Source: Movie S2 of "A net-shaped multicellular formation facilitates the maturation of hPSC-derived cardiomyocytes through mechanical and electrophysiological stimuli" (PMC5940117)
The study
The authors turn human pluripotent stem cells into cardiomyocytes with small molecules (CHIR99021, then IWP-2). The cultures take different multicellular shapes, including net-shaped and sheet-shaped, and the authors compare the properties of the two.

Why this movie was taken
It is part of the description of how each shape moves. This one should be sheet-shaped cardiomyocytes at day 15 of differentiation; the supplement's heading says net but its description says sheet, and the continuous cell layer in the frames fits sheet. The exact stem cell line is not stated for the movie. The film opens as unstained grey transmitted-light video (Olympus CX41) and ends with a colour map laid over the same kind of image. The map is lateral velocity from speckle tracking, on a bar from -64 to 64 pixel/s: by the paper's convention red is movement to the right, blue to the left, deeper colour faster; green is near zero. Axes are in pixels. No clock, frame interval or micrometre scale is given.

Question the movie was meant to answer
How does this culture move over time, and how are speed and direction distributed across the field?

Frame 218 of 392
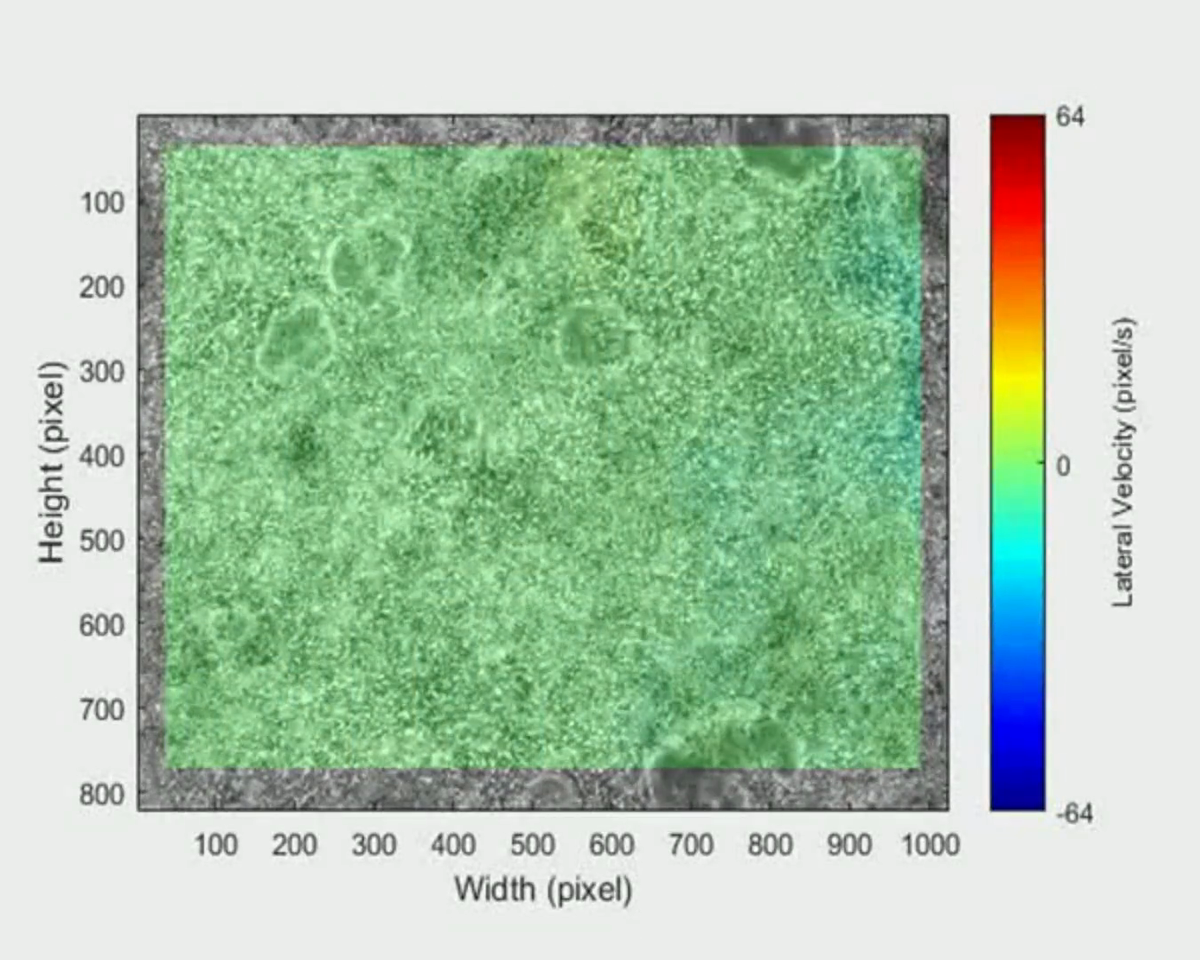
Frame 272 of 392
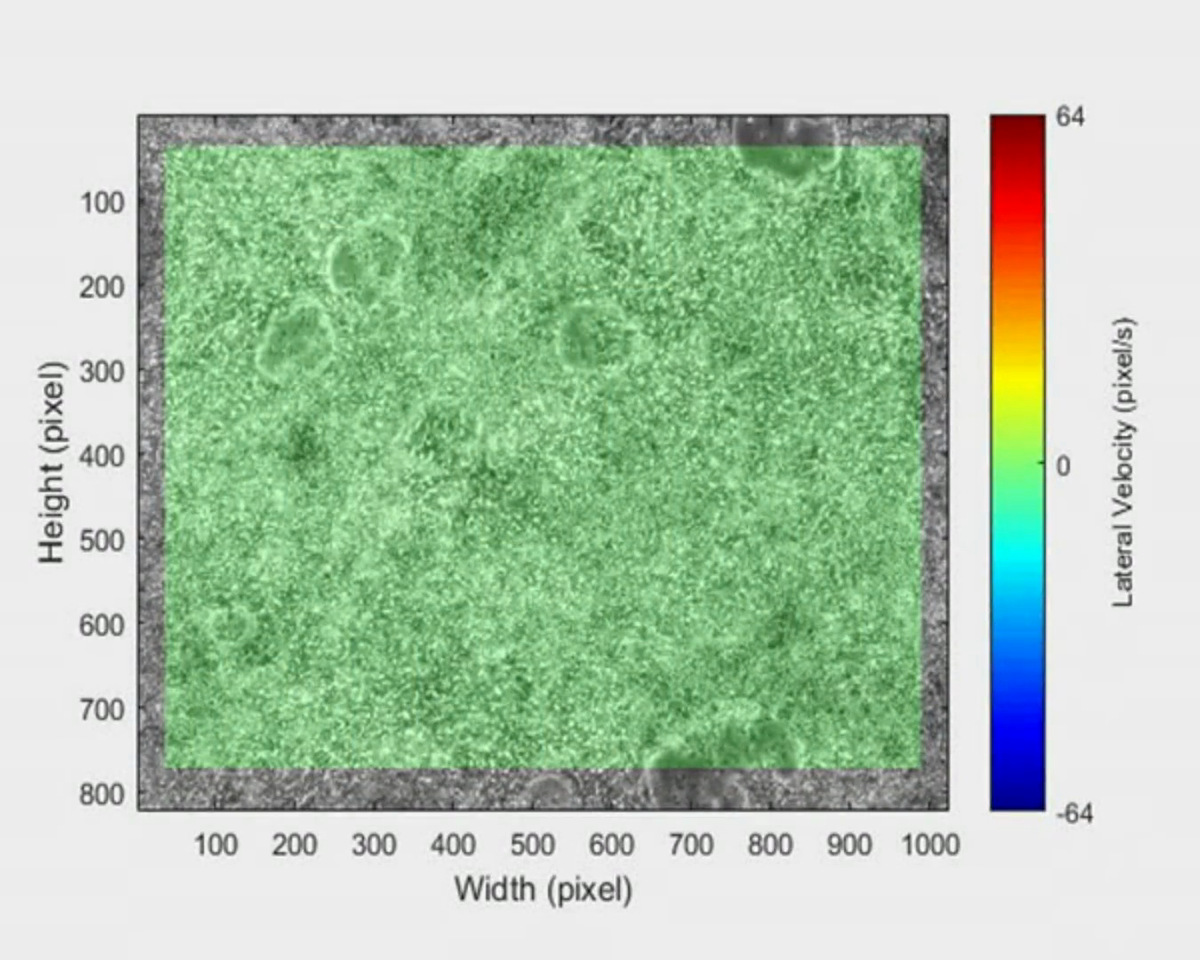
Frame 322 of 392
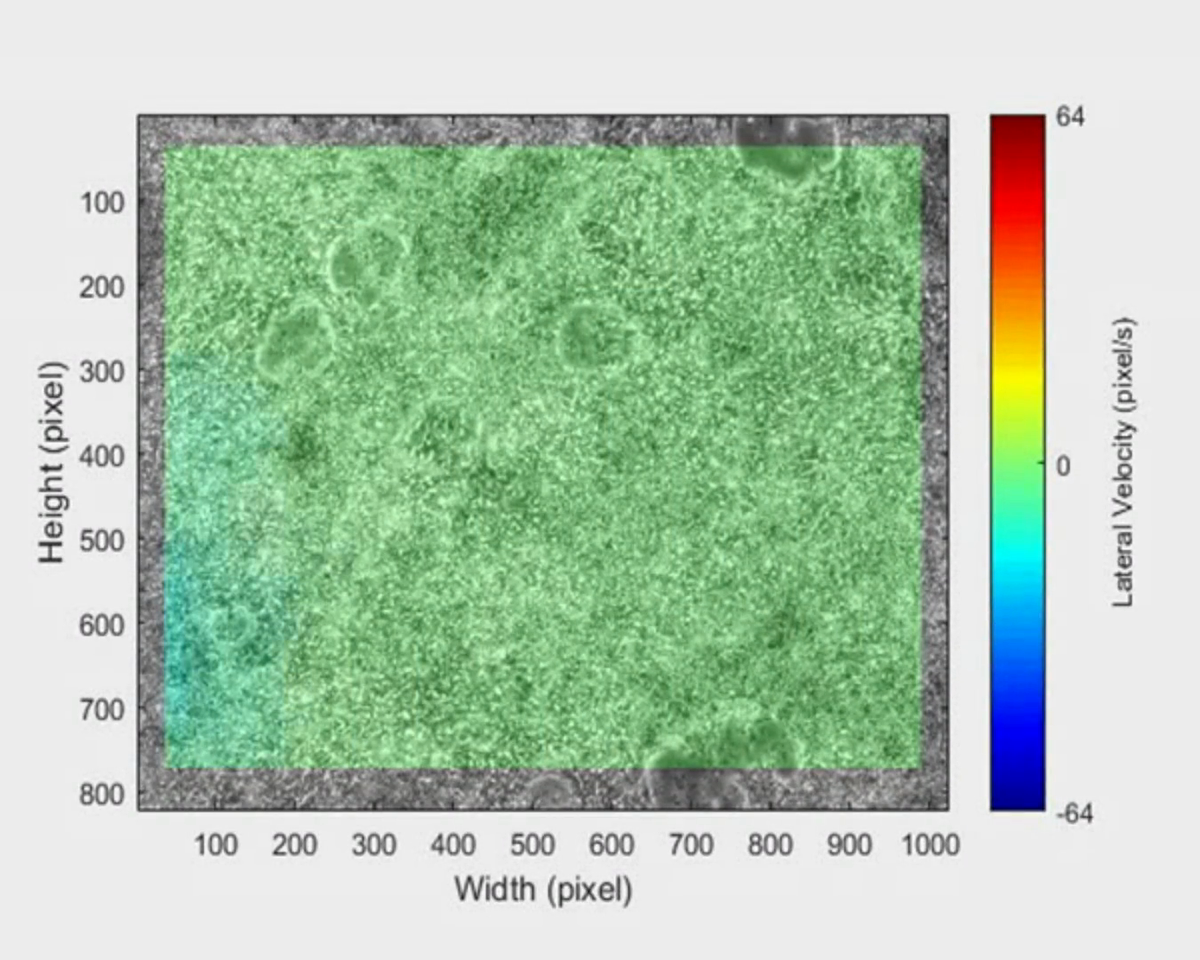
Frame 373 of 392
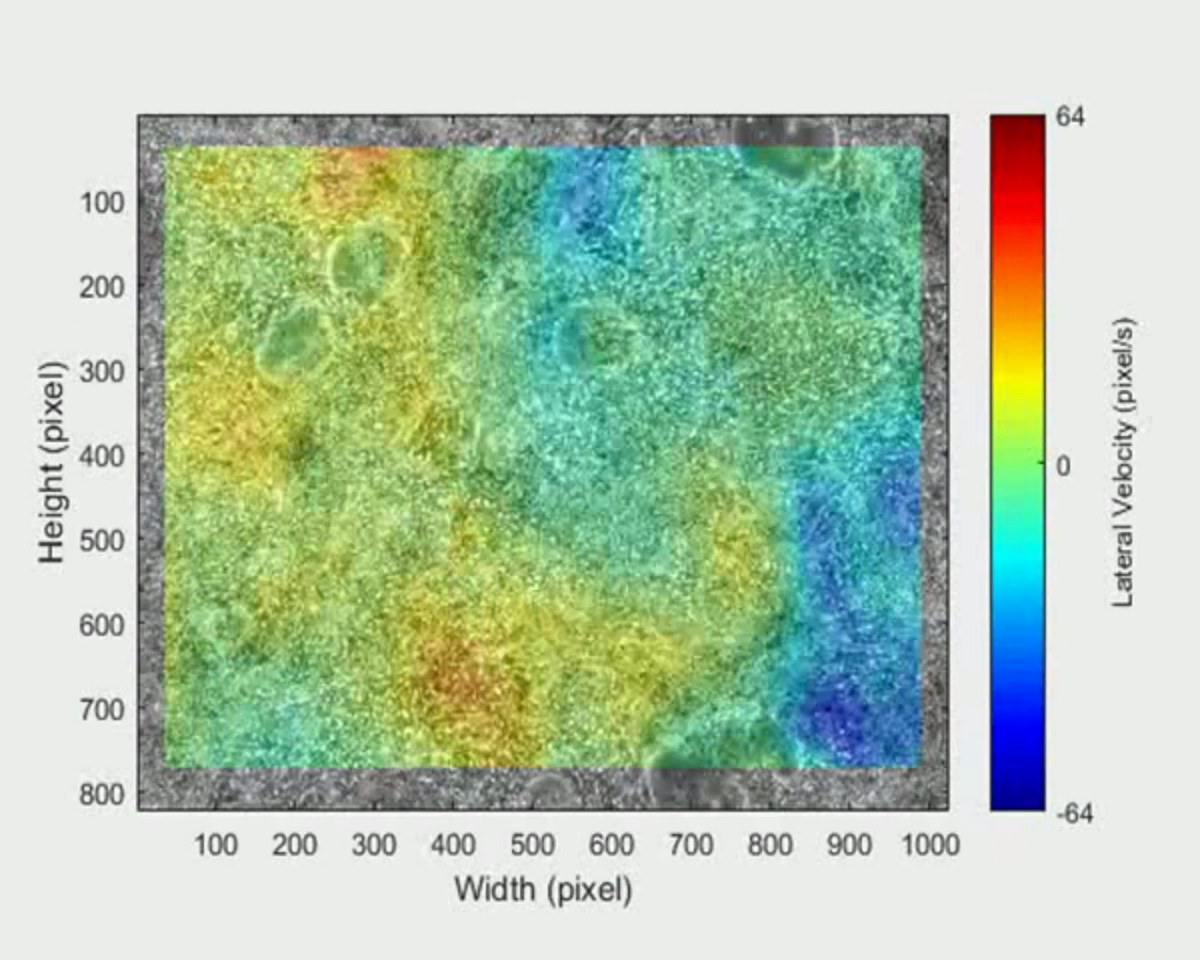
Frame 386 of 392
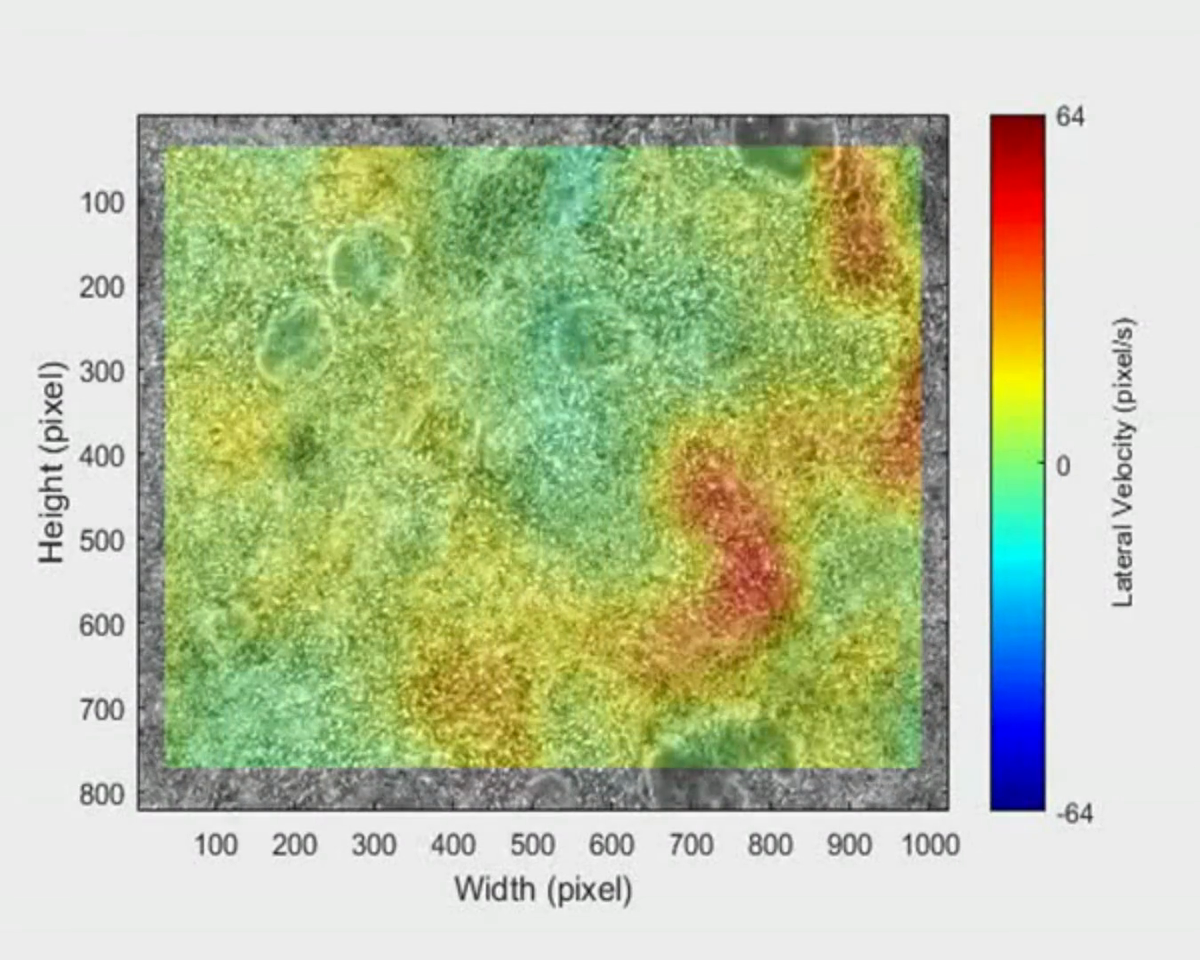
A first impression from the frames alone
A travelling pulse of active tension in a sheet tethered to the dish could explain the left-then-right swing without late-contracting cells outside the field. Seen: right-hand cells first move left toward the wave's origin, then swing right (up to about 40 pixel/s at frame 386), and return left last (frames 170-215). In the unstained beats they stay right of rest while the left is already relaxing. The notes attribute the swing to later-contracting tissue farther right. Alternative inference: in an adherent sheet the net pull follows the gradient of active tension. The arriving front pulls cells back toward already active tissue. The passing relaxation front reverses the gradient and pulls them toward tissue still active ahead. The last leftward move is then recoil. The measured excursion past rest overlaps the start of left-side recoil (about frame 54 against 56-59; about 87 against 89-91), as this model requires. The early, fast part of the swing starts before the left lets go, so elastic return or later contraction must also contribute.

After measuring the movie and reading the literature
Late-contracting heart cells pull a beating sheet back
In one beating sheet of human heart cells, cells on the right are pulled left and then right in all three filmed beats, and the timing fits early-contracting bands on the left followed by late-contracting bands at the right better than one uniform pulse of tension passing through.

The cause is not tested directly: no calcium, force, pacing or wider field exists for this movie. What follows is one field of one culture, three complete beats.

The motion is real. In 3 of 3 beats, right-hand cells first move left 1-2 pixels, swing past rest by 2-2.7 pixels, and return last. It involves 246-254 of 336 right-hand blocks, 224 of them in every beat, far above tracking noise. The colour map shows the same swing but too coarsely to order events.

The proposed cause, one uniform tension pulse in a tethered sheet, fails two tests. First, timing: in 12 of 12 simulated settings such a pulse crosses rest 4.0-6.3 frames after the left lets go. The measured crescent crosses 2.4-2.5 frames before the left corner loses a tenth of its shortening, with 73-82% of the swing done. Second, balance: a uniform pulse must push equally both ways over a beat. The crescent spends 2.4-4 times more displacement-time to the right.

Strain maps show instead a mosaic that keeps its place from beat to beat (correlation 0.97-0.98). Left bands shorten first; about four frames later a strip beside the crescent and then the upper-right edge shorten. The crescent crosses rest within about one frame of these. A simple model with such bands, plus one at or beyond the right edge, comes near the measurements at long tether length, though not exactly.

Several results limit this. Bands inside the field alone fit in none of 12 settings, so the notes' later-contracting tissue to the right stays in play. A single weak patch, which I first favoured, fails on timing. In each beat 51-59 reversing blocks cross after the corner starts to relax, only about half lead by two frames, and 37-72 have more leftward than rightward area. A tenth of left shortening blocks relax at or before the crescent's crossing. Codec duplicates make single timings uncertain by about a frame. Convergence may be passive compression. One part of the proposal stands: relaxation also sweeps left to right, about four frames across.

The source paper's motion figure and movie captions give only amplitudes, velocities and periods. The nearest opened paper, PMC9299844, already explains multiphasic motion on rigid dishes by strong cells stretching weak neighbours; PMC7511828 reports several contraction sites and a possibly stretched centre. What is left as new is a field-wide example with a timing test. Movie S1 is a net and cannot test it. Pacing from the right with calcium imaging and a wider field would decide.

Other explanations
1. Uniform travelling tension pulse in a tethered sheet (the proposal) as main cause: about 5%.
For: activation and relaxation both travel left to right. Median onset of shortening blocks from x<300 to x>=900 lags 3.2, 3.5, 3.4 frames, half-relaxation 3.9, 4.1, 4.0.
Against: simulated in 12 of 12 settings, elastic or viscous, it crosses rest 4.0-6.3 frames AFTER the left strain lets go; measured, 2.4-2.5 before. It requires equal negative and positive area and a smaller right excursion (ratio 0.40-0.73); measured neg/pos 0.25-0.41 in the crescent and ratio about 1.3-1.6. Area imbalance also holds field-wide: median |int u|/int|u| 0.72-0.83.
For it, among blocks: negative area exceeds positive in 44/254, 37/254, 72/246 reversing blocks; positive exceeds 1.5 x negative in 188, 184, 146.
2. Late tissue only beyond the right margin (earlier notes): about 15% alone. My far off-field band gave negative lead in 12 of 12 settings, but a band at/just beyond the edge is part of the best-fitting model, so the notes are partly supported.
3. Elastic or inertial rebound: about 2%; the overshoot exceeds the first excursion.
4. Tracking, codec or drift artefact: about 3%.
5. Other or mixed (uneven adhesion, out-of-plane motion): about 5%.

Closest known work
PMC9299844 (opened), nearest. Same: hiPSC-CM monolayers on rigid glass/plastic move in several phases that differ from place to place; modelled as strong cells shortening while weaker neighbours are stretched. Differs: near-synchronous action potentials and small cell clusters. Left as new here: a field-wide example in which the reversal coincides with delayed shortening of right-hand bands, and a timing/area test against a uniform pulse.
PMC7511828 (opened). Same: motion maps of hiPSC-CM sheets, one-way excitation, several contraction sites, centre possibly passively stretched. Differs: no overshoot timing test.
PMC5940117 (source, passages opened): same movie, not analysed so.
PMC12143780 (abstract only): early local shortening sends a stretching wave along frog muscle fibres.

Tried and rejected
- My own earlier weak-patch model: reproduces the area bias but fails the timing test (lead negative in 11 of 12 settings); dropped.
- Bands inside the field only: 0 of 12 settings fit all measures, 5-6 show no reversal at all; claim narrowed to include the right edge or beyond.
- My earlier phrase that the left corner is the earliest site to relax: wrong; the earliest tenth of left shortening blocks relax at or before the crossing.
- Colour map for ordering: too few steps, ends before relaxation.
- Longer contraction on the right as cause of the imbalance: strip durations about 8-9 frames, like the left corner.
- Baseline drift: median imbalance stays 0.72-0.83 after correction, but crescent neg/pos rises to 0.31-0.49.
- Movie S1: different geometry.

